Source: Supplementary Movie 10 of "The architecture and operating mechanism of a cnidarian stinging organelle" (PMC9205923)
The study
The authors use live and super-resolution imaging, 3D electron microscopy and gene knockdown to study how the nematocyst, a capsule holding a coiled, harpoon-like thread, is built and fires in the sea anemone Nematostella vectensis. The thread has a short shaft and a long thin tubule that carries barbs.

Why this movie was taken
It is one of the high-speed recordings of discharge in living primary polyps, used to follow a moving thread. Animals were incubated with the reactive dye TRITC (1 µM for 1 h as larvae), then grown in dye-free medium for 3-5 days. TRITC labels capsules, shafts and tubule barbs of mature nematocysts; the thread wall itself takes up little dye. Polyps were held under glass and discharge was triggered by adding acetic acid. Genotype is not stated for this movie. Single greyscale panel, spinning disc confocal, 100x objective. The printed clock runs from 0 to 175 ms over 36 frames, about 5 ms apart. Scale bar 10 µm. Labelled threads are already present in the first frame; no structures are annotated.

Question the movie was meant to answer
How do the path and shape of a nematocyst thread change over time as it moves?

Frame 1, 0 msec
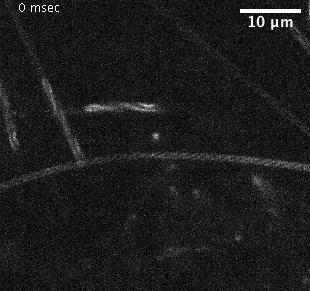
A nematocyst is a secreted capsule made inside a cnidocyte, holding an inverted thread under high pressure. From other work, triggering opens the capsule and the pressure drives out the thread in stages: the tightly packed shaft first shoots out and turns inside out, then the tubule everts through it. Because eversion happens at the advancing tip, uneverted tubule must travel forward inside the tubule already laid down, and the barbs that were folded within end up outside. Acetic acid forces discharge here, and 5 ms sampling can follow the slower tubule stage, though probably not the initial shaft ejection. The question is what route and shape the thread takes.

Several nematocysts have already fired by clock zero. One thread bows smoothly across the whole field, evenly labelled, which fits an extended tubule carrying TRITC-stained barbs. Others run obliquely above it, some faint because they lie out of focus. One brighter stretch, about 12 µm long, resolves into strands that seem to wind around each other, so it is probably a shaft with its helical filaments. The dim spots and short streaks below the bowed thread could be defocused capsules or thread pieces. A single frame cannot show which thread, if any, is still everting.

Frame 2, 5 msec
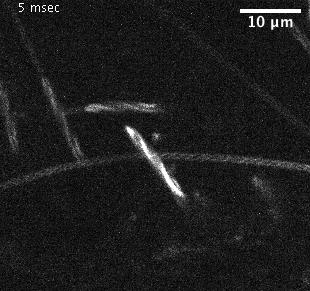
A nematocyst has just fired, putting a new, strongly TRITC-stained rod across the bowed thread where no such structure lay 5 ms earlier. It is about 15 µm long, nearly straight, and built of bright strands that appear to twist around each other, so it is most likely a shaft with its helical filaments. Capsule pressure probably drove it out in less than one frame interval. If it travelled its own length, it averaged at least about 3 mm/s, and the actual ejection could have been much faster.

A faint haze has appeared past the lower end together with the shaft. It could be the shaft's base or the fired capsule lying below the focal plane, which would make the upper end the leading one, but a defocused start of the tubule would look similar. Whether the shaft has fully everted is also unclear. The older threads keep their routes, which suggests they have finished everting, although the bowed one dims beside the crossing, perhaps nudged out of focus.

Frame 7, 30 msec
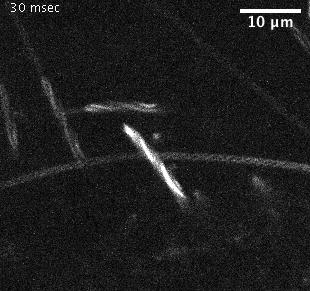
The new shaft stays where it landed: for 25 ms it keeps its route, direction and length of about 15 µm, each end holding to within roughly half a micrometre. Whatever drove it out in under 5 ms therefore stopped just as abruptly, and any later lengthening in this plane is at least a hundred times slower.

The shaft's interior does seem to change slightly. Its upper half, where separate strands showed at 5 ms, fills in and is brighter by about 20 ms. Barbed tubule entering the lumen could add TRITC signal this way, or the helical filaments could be rearranging, but a small tilt into focus would look the same.

No tubule visibly advances from either end; the haze past the lower end brightens a little over the first 10-15 ms and then stays level. In companion recordings of this preparation the tubule follows the shaft within about 5 ms, so discharge here is probably held up, unless eversion continues out of the focal plane. The older threads also keep their shapes, supporting the view that they have finished everting.

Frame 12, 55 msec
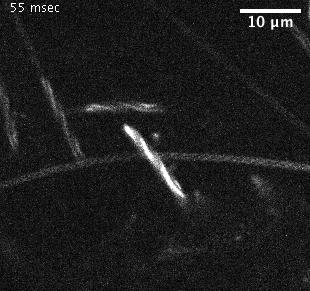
The fired shaft stays parked. Fifty milliseconds after it appeared, it keeps the same line and a length of about 15 µm, so any further advance in this plane averages around 10 µm/s or less, hundreds of times slower than its ejection. No tubule emerges from either end in focus. A stalled discharge, or eversion continuing above or below the plane, would both look like this.

The helical filaments show no progressive change. Near the lower end a thinner TRITC-stained strand remains separated from the main one by a narrow dark gap, as it has been since the shaft arrived; the gap varies from frame to frame without opening steadily, and the shaft's width and brightness stay level. There is therefore no sign of filaments unwinding, or of tubule passing through the lumen, during the standstill. The cause of the hold is not visible: an obstacle at the leading end, low capsule pressure or incomplete shaft eversion could each produce it. The older threads hold their routes.

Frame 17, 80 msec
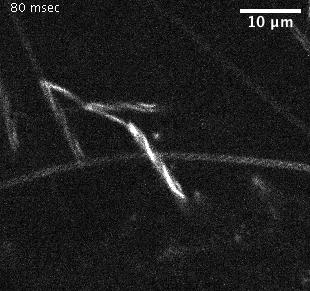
The parked nematocyst restarts: between 55 and 60 ms a thin process, most likely the tubule, extends from the shaft's upper end. That makes the upper end the probable leading end, and the earlier standstill looks more like a pause than a failed discharge. The process spans about 13 µm in one interval, at least about 2.5 mm/s if it grew in the plane; tubule already laid out above or below could instead have swung into focus. It passes the end of the older shaft and halts just short of the neighbouring thread, which could be obstructing it.

The fired shaft changes in the same step. Its upper end shifts by up to about 1 µm, its strands look more distinct and its middle dims by roughly a tenth, as if the filaments loosened to let tubule through. Completion of shaft eversion may have released the tubule, but this is a guess.

From 65 ms the tubule does not stop but creeps. By 80 ms its tip has slid onto the neighbouring thread near that thread's upper end, adding about 2.5 µm of path, an average near 0.13 mm/s and some twentyfold slower than the burst. The stretch beyond the older shaft swings sideways by several tenths of a micrometre as it lengthens, as expected if a tubule still being pushed from behind meets resistance ahead.

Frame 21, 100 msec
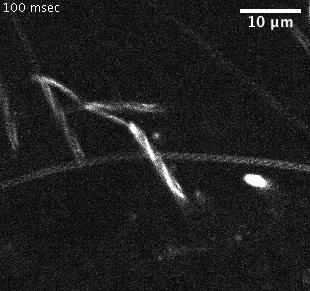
The first tubule keeps creeping. Between 80 and 100 ms its path grows by about 2 µm, near 0.1 mm/s, and from about 95 ms its leading end emerges as a dim stub beyond the neighbouring thread. The advance runs through the interval rather than coming as a single step, so the tubule is probably sliding slowly past the obstruction while eversion continues. Its distal stretch also bows outward by another few tenths of a micrometre, so slow eversion and release of stored bending may both contribute, and refocusing of tubule already laid down could look similar. The shaft behind it keeps its position and separated strands, with no clear sign of material passing through.

By 100 ms, a compact, intensely TRITC-stained body about 4 by 2 µm has appeared below the bowed thread. It lies at the upper end of a dim oblique streak that has been there from the start, and the streak's lower part is still as bright as before. This fits a second nematocyst caught just as it fires: the streak would be its capsule, sloping out of focus, and the body a still dense shaft starting to emerge. A stained capsule pushed into focus is also possible. No tubule visibly leaves it yet.

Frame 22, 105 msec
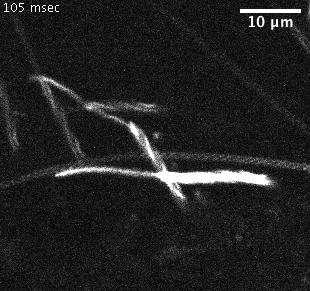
A second nematocyst discharges, showing that the compact body at 100 ms was most likely the start of its shaft, caught while still dense. From that body's position, an intensely TRITC-stained rod about 18 µm long and 2 µm wide now reaches across the first shaft, and a thin process runs about 17 µm further. The rod is probably the shaft and the process the start of the tubule. The leading end has advanced about 30 µm in one interval, averaging roughly 6 mm/s if it travelled in this plane.

The dim streak behind the rod's base loses most of its signal in the same step, which supports reading it as the defocused capsule that has just emptied its stained thread. In a companion recording a firing capsule dims in the same way while an unfired one beside it does not.

The rod looks wider and far brighter than the first shaft, which could mean a larger dye load or filaments not yet unpacked, but most of it saturates the detector, which widens it and would hide any strands. Unlike the first nematocyst, this one shows no resolved pause between shaft and process. The process bows gently near the older thread without a sharp kink, and the first shaft barely moves where crossed, so the two probably pass at different depths.

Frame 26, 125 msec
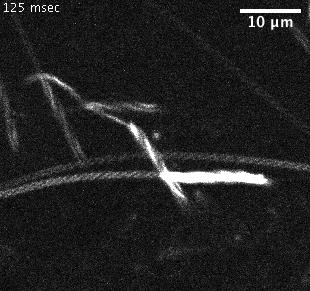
The second nematocyst keeps everting. By 110 ms its tubule has crossed the remaining 9 µm to the field edge, a minimum of about 1.8 mm/s because the tip leaves view. At 110 ms the tubule takes a shallow S-shape beside the older threads; by 115 ms it has relaxed toward a smooth bow, which settles further by 125 ms, a sideways shift of up to about 1.5 µm, probably as axial thrust falls and bending is released.

The tubule's dense TRITC signal fades first near the rod, while the distal part is still bright at 110 ms, then along the whole visible length. It leaves a broader thread, about 1.1 instead of 0.7-0.8 µm wide, at roughly half the brightness and with oblique texture. This fits barbed, uneverted tubule clearing from the lumen and leaving everted barbs outside, although defocus may contribute.

The rod stays parked and largely saturated, so its filaments cannot be followed. Since the tubule has already run out beyond it, it is probably an everted shaft rather than one still packed.

The first nematocyst's tubule slows further without quite stopping: its dim leading end gains a little under 1 µm between 105 and 120 ms and barely moves in the last 5 ms.

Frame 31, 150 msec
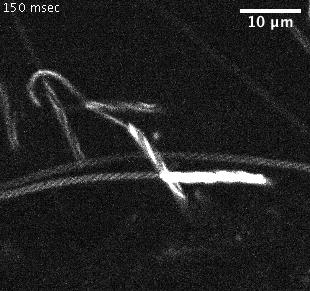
The first nematocyst's tubule speeds up from its near-standstill and curls into a hook. Its leading end turns back around the upper end of the neighbouring thread, adding roughly 4-5 µm of path between 125 and 150 ms. It moves little at first, advances most between 135 and 145 ms, then slows. The average, near 0.2 mm/s, is more than tenfold below the earlier appearance of tubule, if that was in-plane growth.

The arch shifts outward by a little under 1 µm while several times that length is added beyond it, which fits eversion at the tip: new wall is added there, so laid-down tubule need not be dragged along, although back-pressure can still bow it. Contact with the neighbouring thread, built-in curvature or bending under low thrust could each steer the turn, and tubule settling into focus could contribute.

The limb of the arch nearest the older shaft loses about a third of its brightness between 125 and 130 ms and then broadens, while the stretch leaving the first shaft stays thin and bright. Uneverted, barbed tubule may have cleared from that limb, but a shift out of focus as the arch swings is as likely. The older shaft already has its own faint tubule leaving the same end in a different direction, so the arch more probably belongs to the first nematocyst.

The stretch leaving the first shaft straightens slightly, both shafts hold still, and the second tubule settles by about half a micrometre.

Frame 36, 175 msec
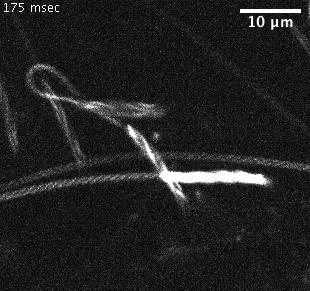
The first nematocyst's tubule everts faster again, closing its hook into a loop. Its tip doubles back across the neighbouring thread by 155 ms, meets the older shaft's end by 160 ms, then runs alongside that shaft. The broad band beside the shaft is probably new tubule, because its front advances along the shaft's flank, about 4 µm between 165 and 170 ms, whereas loosening filaments need not spread that way. Roughly 20 µm is added, averaging about 0.8 mm/s, about fourfold faster than the previous creep, before slowing sharply in the last 5 ms.

The loop rises less than 1 µm and then holds while its tip travels on, strengthening the case for wall being added at the tip. The full reversal of direction shows how sharply the tubule can turn and still evert.

From 155 to 175 ms the stretch leaving the first shaft falls to about half its brightness and broadens, while the newer returning strand stays thin and bright. This could mark the trailing end of barbed, uneverted tubule leaving the base. It is not a simple wave from base to tip, however, since the near limb of the arch dimmed earlier, so focus or uneven barb content must also be considered. The base stretch fading while the tip advances supports, without proving, that both are one thread. The second nematocyst's thread stays put.

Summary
A nematocyst stores pressure in its capsule and uses it to turn an inverted thread inside out: first the shaft, then the tubule. Several threads had already been discharged at 0 ms. A first nematocyst shot a roughly 15 µm shaft into view by 5 ms, then showed no clear in-plane advance for about 50 ms. At 60 ms about 13 µm of a thin process, probably its tubule, appeared beyond the shaft's upper end. It halted near a neighbouring thread, crept past it at 0.1 mm/s or slower and nearly stopped by 125 ms, then curled into a hook by 150 ms and closed a loop by 175 ms.

A second nematocyst began firing by 100 ms. By 105 ms it had produced a dense rod about 18 µm long, probably its shaft, and a leading tubule; by 110 ms the tubule had left the field. Its tubule changed from thin and bright to broader and dimmer, as expected if barbed, uneverted thread clears from the lumen. A dim streak behind its base lost signal as it fired and was probably its capsule, out of focus; the first capsule was not clearly identified.

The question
Partly answered. The second thread ran along a nearly straight to gently bowed path (105 ms), took a shallow S-shape (110 ms), then relaxed into a smooth bow (115-125 ms). The first thread's path passed the older threads with slight bends while its tip crept (60-125 ms), hooked (150 ms) and reversed direction to close a loop (175 ms). Its arch bowed sideways by about 2 µm in all, while more than 25 µm of path was added beyond the initial 13 µm, which supports growth by eversion at the tip with some bending under load. Both shafts broadly held their lines once deployed. The 5 ms interval misses shaft ejection, and a single plane cannot separate pauses from growth out of focus, follow the second tip beyond the field or prove which thread forms the loop's end.

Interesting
The first nematocyst paused, burst, crept and accelerated, whereas the second advanced without a resolved pause, as did nematocysts in companion recordings. An obstacle, friction with glass or neighbours, or low capsule pressure could hold eversion back. The tip slowed beside a neighbouring thread, which favours obstruction at that stage, but nothing shows what held the shaft for the first 50 ms. I am fairly sure of the difference, not the cause. Faster volumetric imaging of capsule and thread, at several osmolarities and without compression, would test this.

The two shafts kept different appearances: one showed separate strands, while the other stayed longer, wider and saturated. They could be different nematocyst types or carry different dye loads; saturation would hide strands in the second. I am fairly sure of the contrast and unsure of its meaning. Unsaturated imaging followed by electron microscopy of the same threads could decide.

Both tubules broadened and dimmed behind their tips, but in different orders. In the second this spread outward from the base within about 5-10 ms. In the first the near limb of the arch dimmed at about 130 ms and the stretch at the base only after 155 ms. The trailing end of uneverted thread could explain the second, while focus or uneven barb content may complicate the first. I am moderately sure. Labelling wall and barbs separately, and measuring tubule diameter along its length over time, would test it.

